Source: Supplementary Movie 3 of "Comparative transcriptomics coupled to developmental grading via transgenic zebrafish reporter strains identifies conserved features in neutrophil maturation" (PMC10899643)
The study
The authors made reporter zebrafish intended to tell neutrophils of different maturation stages apart in living animals, and examine how these cells behave and which genes they express.

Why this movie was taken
It is part of tests in a model of pre-neoplastic melanoma. The larva is quadruple transgenic: Et(kita:GAL4) drives UAS:EGFP-HRAS_G12V, so kita skin cells carry an oncogenic RAS tagged with EGFP; lysC:CFP-NTR labels neutrophils; mmp9:Citrine-CAAX is a membrane-directed reporter of mmp9 expression. The colour key is not given: green is probably EGFP-RAS cells, magenta lysC:CFP neutrophils, and yellow-orange neutrophils also carrying mmp9:Citrine. Single panel; each frame is a maximum projection of a confocal z-stack (3 µm steps, 40x water objective, zoom 1.7), one every 3 min 39 s, starting at 78 hours post fertilization. The printed clock (h:min:s) runs from 0 to about 3 h 17 min. The stated scale bar is 50 µm, but none is visible in the frames checked.

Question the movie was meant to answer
How do neutrophils with and without the mmp9 reporter behave around RAS-expressing cells?

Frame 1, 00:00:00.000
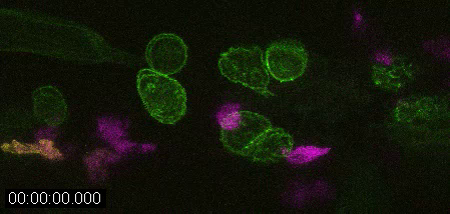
Skin cells carrying oncogenic RAS are sharing the larval tissue with neutrophils, the innate phagocytes that patrol it. The kita driver is active in melanocytes and some mucus-secreting skin cells [PMC3001901], so these rounded cells could be either. HRAS_G12V is constitutively active and normally anchors to membranes through lipid tails, so EGFP traces the outlines of rounded or oval cells, several in touching pairs; two at the far side look patchy and granular, perhaps blebbing, damaged or only partly captured. In other zebrafish work, such pre-neoplastic cells attract neutrophils through wound-like hydrogen peroxide [PMC3001901], and the neutrophils can support their growth [PMC3398414].

Neutrophils crawl by extending an actin-rich front and retracting the rear. lysC:CFP marks them broadly, while mmp9:Citrine reports mmp9 promoter activity, not the protease itself or its secretion. The experiment asks whether the two groups treat RAS cells differently.

At the start, neutrophils are already among the RAS cells. Two CFP-only neutrophils flank one RAS pair: one is compact and overlaps its edge, the other is stretched and tapers away, a shape suggesting motility. A third abuts a patchy RAS cell. One strongly mmp9-positive neutrophil lies elongated below a lone RAS cell, and a second, much weaker one lies nearby, so the reporter looks graded rather than all-or-none. Projection through depth means overlap does not prove contact, and one frame cannot show recruitment.

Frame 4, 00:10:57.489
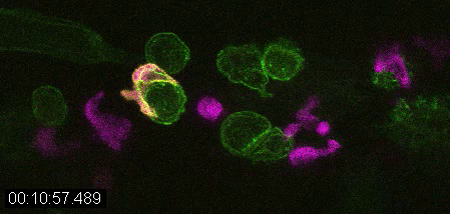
The mmp9-positive neutrophil has travelled to an oncogenic RAS cell and moulded itself around it. If the brightest Citrine cell is the same one throughout, it crossed about three RAS-cell diameters within seven minutes, embraced the cell's lower side, then shifted to its upper and left side, filling a space between two EGFP walls there and leaving a short process outside. Its Citrine was present before arrival, so this contact did not switch the reporter on. Such spreading probably combines adhesion with actin-driven protrusion. The RAS cell persists without visible loss of material, which argues against whole-cell engulfment. In other larvae, however, lysC-positive cells broke off only small fragments of RAS cells, while macrophages took whole ones [PMC3001901], so nibbling too fine to see here remains possible.

A CFP-only neutrophil was there first: it covered the same double-walled shoulder, then left a portion between the two walls while sliding across the upper neighbour, and was no longer there by 11 minutes. The compact one left the lower pair and rounded up, while the tapered one stayed and extended a process. Another now drapes over a patchy RAS cell. Both groups therefore make brief visits; this does not yet separate their behaviour or show directed attraction.

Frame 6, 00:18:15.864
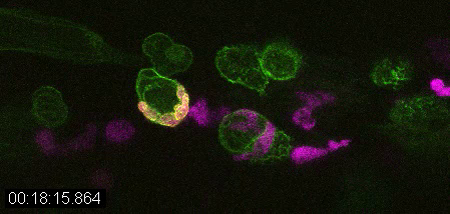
The mmp9-positive neutrophil keeps crawling around the same oncogenic RAS cell rather than settling on it. It first throws a long arm over the upper neighbour while its rear stays anchored, then withdraws and, within one frame interval, reappears as a lobed crescent along the opposite, lower side. An EGFP outline continues outside the crescent, and an empty double-walled pocket remains where the neutrophil had been. It therefore probably squeezes beneath an EGFP-bearing membrane, either between closely apposed RAS cells or in a deep fold of one cell; projection cannot separate these from true entry. The RAS cell is dented but persists, so engulfment remains unsupported.

CFP-only neutrophils are just as restless: one now lies across the lower pair near its junction, while another abuts the mmp9-positive cell's side. The draped neutrophil has left its patchy RAS cell, which remains granular, whereas the tapered neutrophil stays put. The upper RAS cell, round until now, became two-lobed as the arm crossed it and is still two-lobed once the arm has gone. The contact may have deformed it or displaced a neighbour into view; division is unproven.

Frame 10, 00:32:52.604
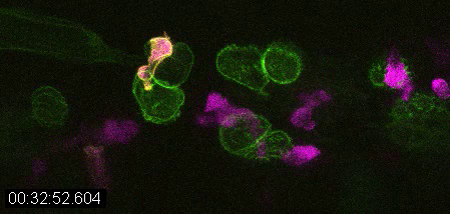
The mmp9-positive neutrophil is shuttling between two neighbouring oncogenic RAS cells by a repeated route. It sends an arm along one flank of the lower cell onto the upper one, pulls back into the lower crescent for at least two frames, then moves most of its body up within one interval. A thin neck and beaded tail still trail at the lower cell's shoulder, probably its narrowed rear pulling free of a tight gap. The double-walled pocket has largely closed and the RAS cell has filled out, so the deformation was reversible, supporting squeezing over engulfment. The upper cell's smaller lobe shrank before being covered, which argues against division and suggests a bulge or shifting overlap.

CFP-only neutrophils also revisit RAS cells: one near the granular cell extends and withdraws a process, then a bright neutrophil covers much of that cell. At the lower pair, neutrophil material shifts from the junction toward one edge, and the tapered neutrophil shortens but stays. Repeated probing is therefore not exclusive to the mmp9-positive cell.

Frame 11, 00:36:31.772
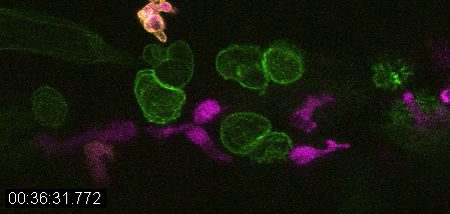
The mmp9-positive neutrophil has ended its visit: within one interval it freed its trailing tail from the lower RAS cell, left the upper one and crawled to the edge of the field. It now has several lobes and a short blunt process pointing back toward the RAS cells, probably the retracting rear. Both RAS cells remain with continuous EGFP outlines. The lower one has filled out, while the upper keeps a notch where the neutrophil's body lay, so its membrane has yet to relax. Its smaller lobe is visible again, so it had been hidden rather than lost. This supports squeezing and probing over killing, although Citrine could mask small EGFP fragments inside the neutrophil.

Not every reporter-positive neutrophil behaves this way: the weaker mmp9-positive cell lies off the RAS cells, in the tissue below, with no RAS cell overlapped.

CFP-only neutrophils disengage too. The material over the lower pair has resolved into a compact cell and an elongated one beside it, leaving both RAS outlines intact. The tapered neutrophil extends a thin, branched process away from the pair. The granular RAS cell, uncovered again, is fragmented with bright clumps; it was already patchy, so neutrophil damage is unproven.

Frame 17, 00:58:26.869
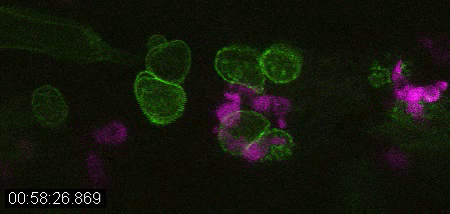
CFP-only neutrophils again use the tight route taken by the mmp9-positive cell, so squeezing around RAS cells does not require detectable reporter expression. At 40 minutes the mmp9-positive neutrophil reached back toward the upper RAS cell and was out of view by the next frame. Meanwhile a CFP-only neutrophil filled the lower cell's double-walled pocket, crossed the junction and was gone by 47 minutes. The pocket narrowed again, supporting a reusable fold or gap that recoils elastically. The upper cell's main body also rounded out, but it keeps a small bud it did not have at the start, so its recovery is incomplete, or a neighbour has shifted into view.

Neutrophil activity then shifts to the lower pair. The compact neutrophil extended onto it, and CFP material curved along its larger cell inside the outer EGFP outline. CFP-only neutrophils then surrounded the smaller cell, which shrank to a compact EGFP ring at 55 minutes, through compression or masking. By 58 minutes several neutrophil bodies cluster there, bridging toward the pair above. This may be signalling between neutrophils or a shared RAS-cell cue, but chance convergence remains possible. The tapered neutrophil has left.

The granular RAS cell, revisited repeatedly, now shows less EGFP beside a large neutrophil mass; masking, breakdown or uptake could explain this.

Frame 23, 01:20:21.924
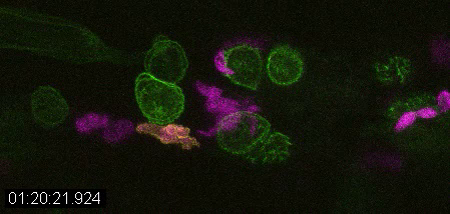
Neutrophils are patrolling between oncogenic RAS cells in brief visits, whether or not they report mmp9. An mmp9-positive neutrophil, perhaps the earlier one returning, enters branched, drapes over the isolated RAS cell, curls round its far side and leaves. It then passes two slow CFP-only neutrophils to reach the underside of the double-walled cell. The isolated cell stays intact, again favouring probing over killing.

CFP-only neutrophils range as widely. One stretches from the cluster on the lower pair to the double-walled cell's upper neighbour and exits, so the cluster was transient. Another probably arrives trailing a thin tether, wedges between the two RAS cells above that pair, then wraps the far one. A gap now separates these two, suggesting that squeezing pushed them apart.

Some CFP material lingers on the lower pair, whose smaller RAS cell has become ragged, perhaps blebbing; neutrophil damage is unproven. The granular RAS cell's EGFP is visible again once uncovered, so masking explains at least part of its earlier apparent loss.

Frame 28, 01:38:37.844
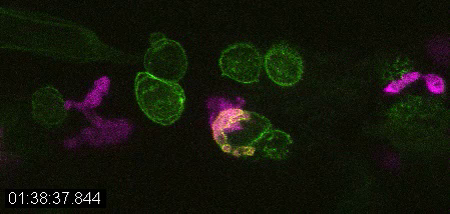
The mmp9-positive neutrophil has moved on to the lower RAS pair and is wrapping its larger cell, again by sliding around it rather than settling. It first stretched beneath the pair with a long tail, then for one frame Citrine fell to a faint trace at the smaller cell's outer edge, as if most of the neutrophil had moved out of the imaged depth, and it returned at the junction. From there it arched over the larger cell, and within one interval most of its body shifted to the opposite side. Beaded, Citrine-lined remnants along the lower edge are probably its retracting rear, though shed membrane or vesicles are possible. It now overlaps a CFP-only neutrophil that has lingered there throughout, so the two groups can share one RAS cell.

Meanwhile a CFP-only neutrophil occupied the double-walled pocket and left within about seven minutes. Another quickly crossed to the upper granular cell, covered it and withdrew.

The smaller cell of the lower pair has regained a smoother, rounder outline, which weakens my earlier suggestion of damage; the raggedness was probably reversible deformation. The upper granular cell looks patchier, but EGFP loss remains unproven.

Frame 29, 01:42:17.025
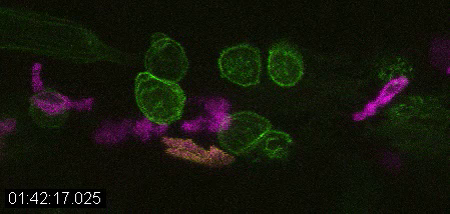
The mmp9-positive neutrophil has let go of the lower pair's larger RAS cell within one interval. It now lies stretched beside that cell, with two blunt arms pointing toward the underside of the double-walled cell. That shape suggests a split leading edge and travel back the way it came; its serrated border probably reflects movement during scanning rather than fine protrusions. No Citrine-lined beads remain along the RAS cell, so they were more likely its retracting rear than shed membrane. The RAS outline stays continuous, again consistent with wrapping without engulfment.

The lingering CFP-only neutrophil keeps its hold on the same RAS cell while extending toward the double-walled one, whose lower edge another CFP-only neutrophil now reaches. A third has moved onto the isolated RAS cell, with processes projecting from two sides. Near the upper granular cell, one neutrophil has elongated away. The two groups still share brief, mobile contacts, though this CFP-only cell stays longer.

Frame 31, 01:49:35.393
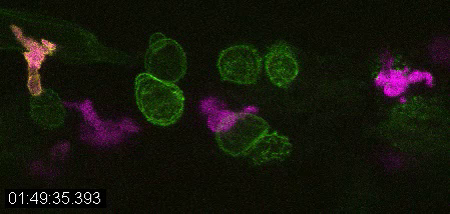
The mmp9-positive neutrophil is travelling rather than probing. Assuming the one bright Citrine cell is the same throughout, it leaves the lower pair, passes under the double-walled cell and reaches the far side of the isolated RAS cell, over four RAS-cell diameters in about seven minutes. Its branched end now points away from that cell, while a blunt process, probably its rear, still touches it. Citrine rims this process and CFP fills the main body, as expected for membrane and cytoplasmic reporters.

The CFP-only visitor had already left the isolated cell, whose outline stays round; another now reaches a thin process toward it. The lingering neutrophil still holds the lower pair's larger cell, adding a short arm. Another neutrophil rounds into a lobed mass over the granular cell, masking its EGFP again.

The pair's smaller cell is ragged again with no visible neutrophil on it, so my explanation of simple reversible deformation now looks incomplete: recurrent blebbing or ruffling of its own is plausible.

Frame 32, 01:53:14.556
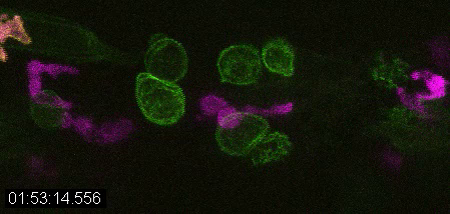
A CFP-only neutrophil is now threading past the isolated RAS cell toward the place the mmp9-positive neutrophil has just left. Its thin process has become a long arm that crosses the RAS cell and bends sharply beyond it, while a beaded rear trails behind, although two overlapping neutrophils could look similar. It may be following a shared tissue path or a signal from the first cell; one sequence cannot distinguish these from chance. The mmp9-positive neutrophil has let go and is partly out of view, while the RAS cell persists.

The lingering CFP-only neutrophil keeps its body on the lower pair. A long, bright-tipped process now runs from it along the RAS cell's edge; it could be its own extended arm, but the bright far end joined by a dim strip fits equally well with a second neutrophil sliding away.

At the granular cell, the neutrophil withdraws into a hooked shape, uncovering patchy EGFP. Masking is confirmed again, with no clear uptake. In the pair above, the smaller RAS cell becomes pointed without a visible neutrophil touching it, so RAS cells probably also change shape themselves.

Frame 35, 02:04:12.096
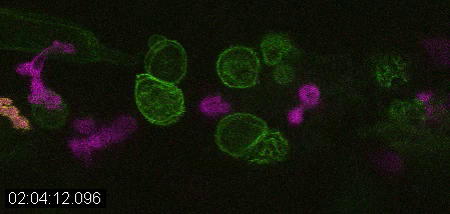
The CFP-only neutrophils are ending long contacts and redistributing, while one RAS cell changes shape without them. On the isolated RAS cell, a neutrophil gathers its body at one side, leaves within one interval with several competing protrusions, then it or another returns to drape the cell again. The RAS cell was round when bare. The beaded material near it stays behind as a separate neutrophil, so two cells had overlapped. The mmp9-positive neutrophil, if the same one, re-enters beside this RAS cell without clearly touching it.

The lower pair's contact also resolves into two bodies, so the long process was probably a second neutrophil. One stays compact nearby; the other moves off and becomes a two-lobed dumbbell, perhaps pausing.

In the pair above, the smaller RAS cell shrinks as a dimmer EGFP body appears beneath it, with no neutrophil visibly touching. Large blebbing or fragmentation is plausible, but an underlying cell or division remains possible. Its partner stays intact, and the granular cell, again uncovered, retains patchy EGFP.

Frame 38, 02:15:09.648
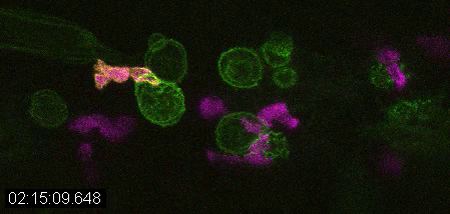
The mmp9-positive neutrophil has threaded through the double-walled RAS cell's pocket again and is emerging from its upper end. It passed beneath the isolated RAS cell and slow CFP-only neutrophils, then lay partly between the two EGFP walls with a tail outside. Within one further interval it turned outward, with a branched, probably leading end beyond the RAS cell and a narrow rear caught at the junction. The RAS cell rounds up and the pocket nearly closes, supporting passage through a reusable, elastic gap. The pocket had begun widening before Citrine entered, so RAS-cell movement or the CFP-only neutrophil touching its underside may contribute.

That CFP-only neutrophil probably continued to the lower pair, where the former dumbbell also arrives; neutrophil material now spans the pair's junction, so contact resumes without detectable mmp9 reporter.

The dim EGFP body in the upper pair persists and gains a clear rim, making a transient bleb less likely; a separate cell or large fragment remains possible.

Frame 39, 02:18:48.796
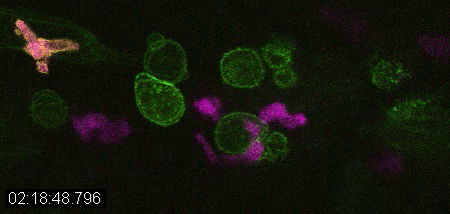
The mmp9-positive neutrophil has pulled its rear free of the RAS-cell junction and crawled nearly two RAS-cell diameters away within one interval, bypassing the isolated RAS cell. It now has three arms and overlaps a faint, elongated EGFP-bearing structure, though projection cannot show contact. The arm pointing back is lined by Citrine but poor in CFP, like the earlier trailing rear, so it is probably a thin, retracting tail; the others may be competing fronts.

The double-walled RAS cell's pocket has shrunk to the narrow double rim it had at the start, and the rest of its membrane lies flat against its neighbour, with a pointed shoulder where the neutrophil emerged. Both outlines stay continuous, supporting passage through an elastic gap without engulfment.

A CFP-only neutrophil has left the granular cell, again uncovering patchy EGFP. Others hold the lower pair's junction, one extending a thin process outward, while the smaller RAS cell shows a clearer outline. Longer holding and rapid transit therefore coexist, but one tracked Citrine cell cannot link either to mmp9.

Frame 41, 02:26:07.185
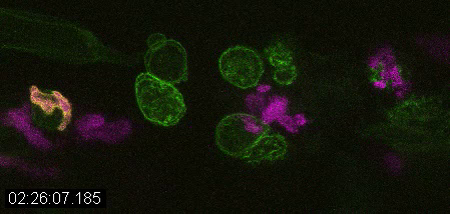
The mmp9-positive neutrophil has returned to the isolated RAS cell it had just bypassed. It first planted a flattened foot on that cell through a long arm while its body stayed at the field's edge, then drew the body across within one interval and wrapped a curved arm down the far side. The branch facing the RAS cell probably became the winning front, perhaps guided by a local cue. Because this Citrine-lined, CFP-poor arm led the advance, that appearance does not identify a retracting rear, as I suggested. EGFP persists beneath the cup, so completed engulfment is unsupported.

A CFP-only neutrophil has arrived beside the same cell. Other CFP material briefly strings out between the double-walled cell and the lower pair, then disappears as neutrophils cluster above the pair. Once its junction is cleared, the pair's smaller RAS cell broadens against its partner, consistent with released compression or unmasking. Another neutrophil covers the granular cell again.

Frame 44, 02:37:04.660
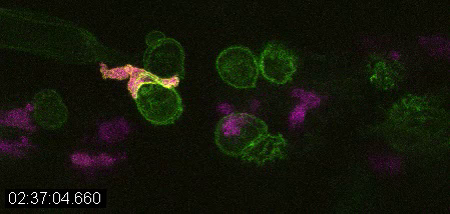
The mmp9-positive neutrophil has gone back to the double-walled RAS cell and wedged itself between that cell and its upper neighbour. It first kept a hooked end on the isolated cell while a long arm reached past the slow CFP-only neutrophils. It then pulled free to lie along the double-walled cell's underside, and within one further interval reached the junction, one arm emerging on the far side and another trailing or probing outward. The pocket was already slightly open before it arrived, so it probably exploits an existing weak point. The RAS cell below flattens on top, consistent with compression, and the isolated cell is round and intact after release, again arguing against engulfment.

CFP-only neutrophils briefly clear the lower pair, then neutrophil material returns over its larger cell. The granular cell, uncovered again, keeps patchy EGFP.

In the upper pair, the two EGFP bodies became one rounded, granular profile with no visible neutrophil overlapping it. This revives a large retracting bleb or shifting overlap and weakens my suggestion of a separate fragment.

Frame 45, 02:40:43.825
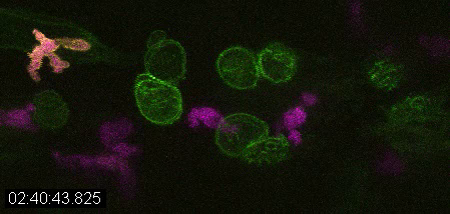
The mmp9-positive neutrophil has pulled completely out of the RAS-cell junction and, within one interval, crawled about two RAS-cell diameters to lie over the faint, elongated EGFP structure, bypassing the isolated RAS cell. It now spreads at least four blunt arms, probably competing actin-driven fronts before one direction wins. The arm facing the RAS cells is again Citrine-lined and CFP-poor, but could be rear or probe.

The double-walled RAS cell, flattened on top while the neutrophil was wedged there, bulges back into the vacated space with a narrow double rim at its shoulder. That recovery again supports elastic compression, with no sign of engulfment.

On the lower pair, the CFP-only neutrophil has moved most of its body off the larger cell, leaving a dim portion overlapping it. Another has become lobed beside the smaller RAS cell, whose outline fills out. The slow CFP-only neutrophils now form a branched array, probably several overlapping cells. Disengagement therefore occurs in both groups.

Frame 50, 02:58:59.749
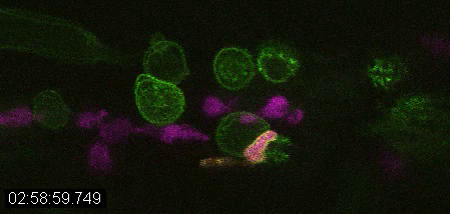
The mmp9-positive neutrophil alternates local probing with fast transit, and is now wedged at the junction of the lower RAS pair. It first cupped the isolated RAS cell, withdrew with a foot still on it, then returned to the faint EGFP structure, leaving that RAS cell round. If it is the same cell, it then reached the double-walled cell's underside within one interval, forked into two parallel arms facing the lower pair, and crossed about three RAS-cell diameters in the next. The arms were probably competing fronts; a Citrine-lined, CFP-poor strand below the larger RAS cell now looks like the trailing rear.

A CFP-only neutrophil stretches along much the same path behind it, which could reflect a shared cue or simply shared tissue space. Others gather above the lower pair, one slightly overlapping its larger cell.

The pair's smaller RAS cell was ragged before Citrine arrived, so this visit did not cause that change; its reduced EGFP area now may be masking. The double-walled cell keeps a narrow, slightly varying shoulder gap with no neutrophil inside, so the opening outlasts its visitors. In the upper pair, the smaller RAS cell gathers EGFP into bright rim spots without a neutrophil touching it, again suggesting that it reshapes by itself.

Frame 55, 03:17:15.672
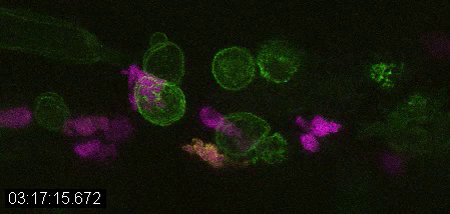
The mmp9-positive neutrophil has spent about 15 minutes exploring nearly the whole surface of the lower pair's larger RAS cell, then left within one interval. From the junction it wraps the opposite flank while a second portion remains at the junction, caps the top with several arms, and returns to the junction as a strip. It now points a branched front away, trailing a thin Citrine-lined rear beneath the pair. Both RAS cells remain, and the smaller one's outline fills out, supporting masking over loss. Local probing can therefore be prolonged in this cell too.

CFP-only neutrophils take over contact: one lays a dim arm across the same RAS cell, while another reaches the double-walled cell within one interval and spreads over its upper flank. EGFP there looks wrinkled and speckled, probably membrane deformed by squeezing; uptake is unproven. A third leaves the pair as a lobed cell.

By the end, both groups have probed, squeezed and detached, with no clear RAS-cell engulfment; one tracked Citrine cell cannot establish an mmp9-dependent difference.

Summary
Neutrophils patrol this tissue by crawling, briefly touching, wrapping and squeezing past skin cells that carry oncogenic RAS. They are already among the RAS cells at time 0, so the movie shows continued surveillance, not first recruitment. A CFP-only neutrophil enters the double-walled pocket of one RAS cell at 4–7 minutes. The strongly mmp9-positive neutrophil reaches that cell by 7 minutes, fills the pocket at 11, shuttles between its lower side and the upper neighbour, and leaves by 37. CFP-only neutrophils use the pocket again at 40 minutes and at 1 h 24 min, and several gather at the lower pair by 58 minutes before dispersing. An mmp9-positive neutrophil, probably the same one, returns at 1 h 02 min, drapes over the isolated cell at 1 h 09 min, wraps the lower pair, and passes through the pocket at 2 h 11–2 h 15 min. It cups the isolated cell at 2 h 26 min and explores the lower pair for about 15 minutes before leaving at 3 h 17 min. Most RAS cells dent, recover and keep continuous EGFP outlines, but the upper neighbour keeps a small bud from about 15 minutes to the end. No whole-cell engulfment is seen; removal of tiny fragments, which neutrophils do in other larvae [PMC3001901], could be missed here.

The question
The movie answers the question partly. Neutrophils with and without detectable mmp9 reporter both probe, wrap, squeeze past and leave RAS cells (mmp9-positive: 0:11, 1:09, 2:11–2:15, 2:26; CFP-only: 0:04–0:07, 0:40, 1:24, 3:17). The strongly mmp9-positive cell often alternates local wrapping with rapid transit between several RAS cells, while some CFP-only neutrophils remain nearby longer. Others move just as freely, however, and its own last visit was prolonged (2:59–3:14). In the study's companion movie of an older larva, one mmp9-positive neutrophil stays beside a RAS cluster for all 43 minutes, so fast transit is not a fixed property. A second, weaker mmp9-positive neutrophil is seen intermittently in the first 40 minutes, clear of the RAS cells. With one Citrine cell that can be followed, exits from view and overlapping CFP-only cells, no reporter-linked difference is established. Citrine was present before contact, and without normal skin cells for comparison, RAS-specific attraction is untested.

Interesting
1. Neutrophils of both groups reuse one RAS-cell pocket (CFP-only 0:04–0:07, 0:40, 1:24; mmp9-positive 0:11, 2:11–2:15), which narrows after each visit but never fully closes. It could be an elastic gap that channels traffic, without needing high mmp9 expression. I am fairly confident of reuse, less of its anatomy. Faster, finer z-stacks with a second membrane marker, or correlative electron microscopy, would test this.

2. RAS cells change shape without visible neutrophil contact: the upper pair's smaller cell becomes two EGFP bodies, then one rounded profile with bright rim spots (2:04–2:59). RAS-driven contractility and blebbing could explain this; overlap could too. By contrast, the bud on the double-walled cell's upper neighbour first appears as the mmp9-positive arm crosses it (0:15). Confidence is moderate for the changes and low for their causes. Neutrophil depletion with metronidazole through NTR, myosin inhibition and nuclear labelling would separate these.

3. The granular RAS cell survives repeated visits. Its EGFP, measured when uncovered, falls to about two thirds of its starting level near 1 h 57 min but is back to about 94% at 3:17, in a more clumped pattern. This argues against steady loss to neutrophils, although shifts in depth may contribute to the dip. I am fairly confident that there is no net loss, but not of the cell's health. Death reporters and EGFP-uptake measurements would help.

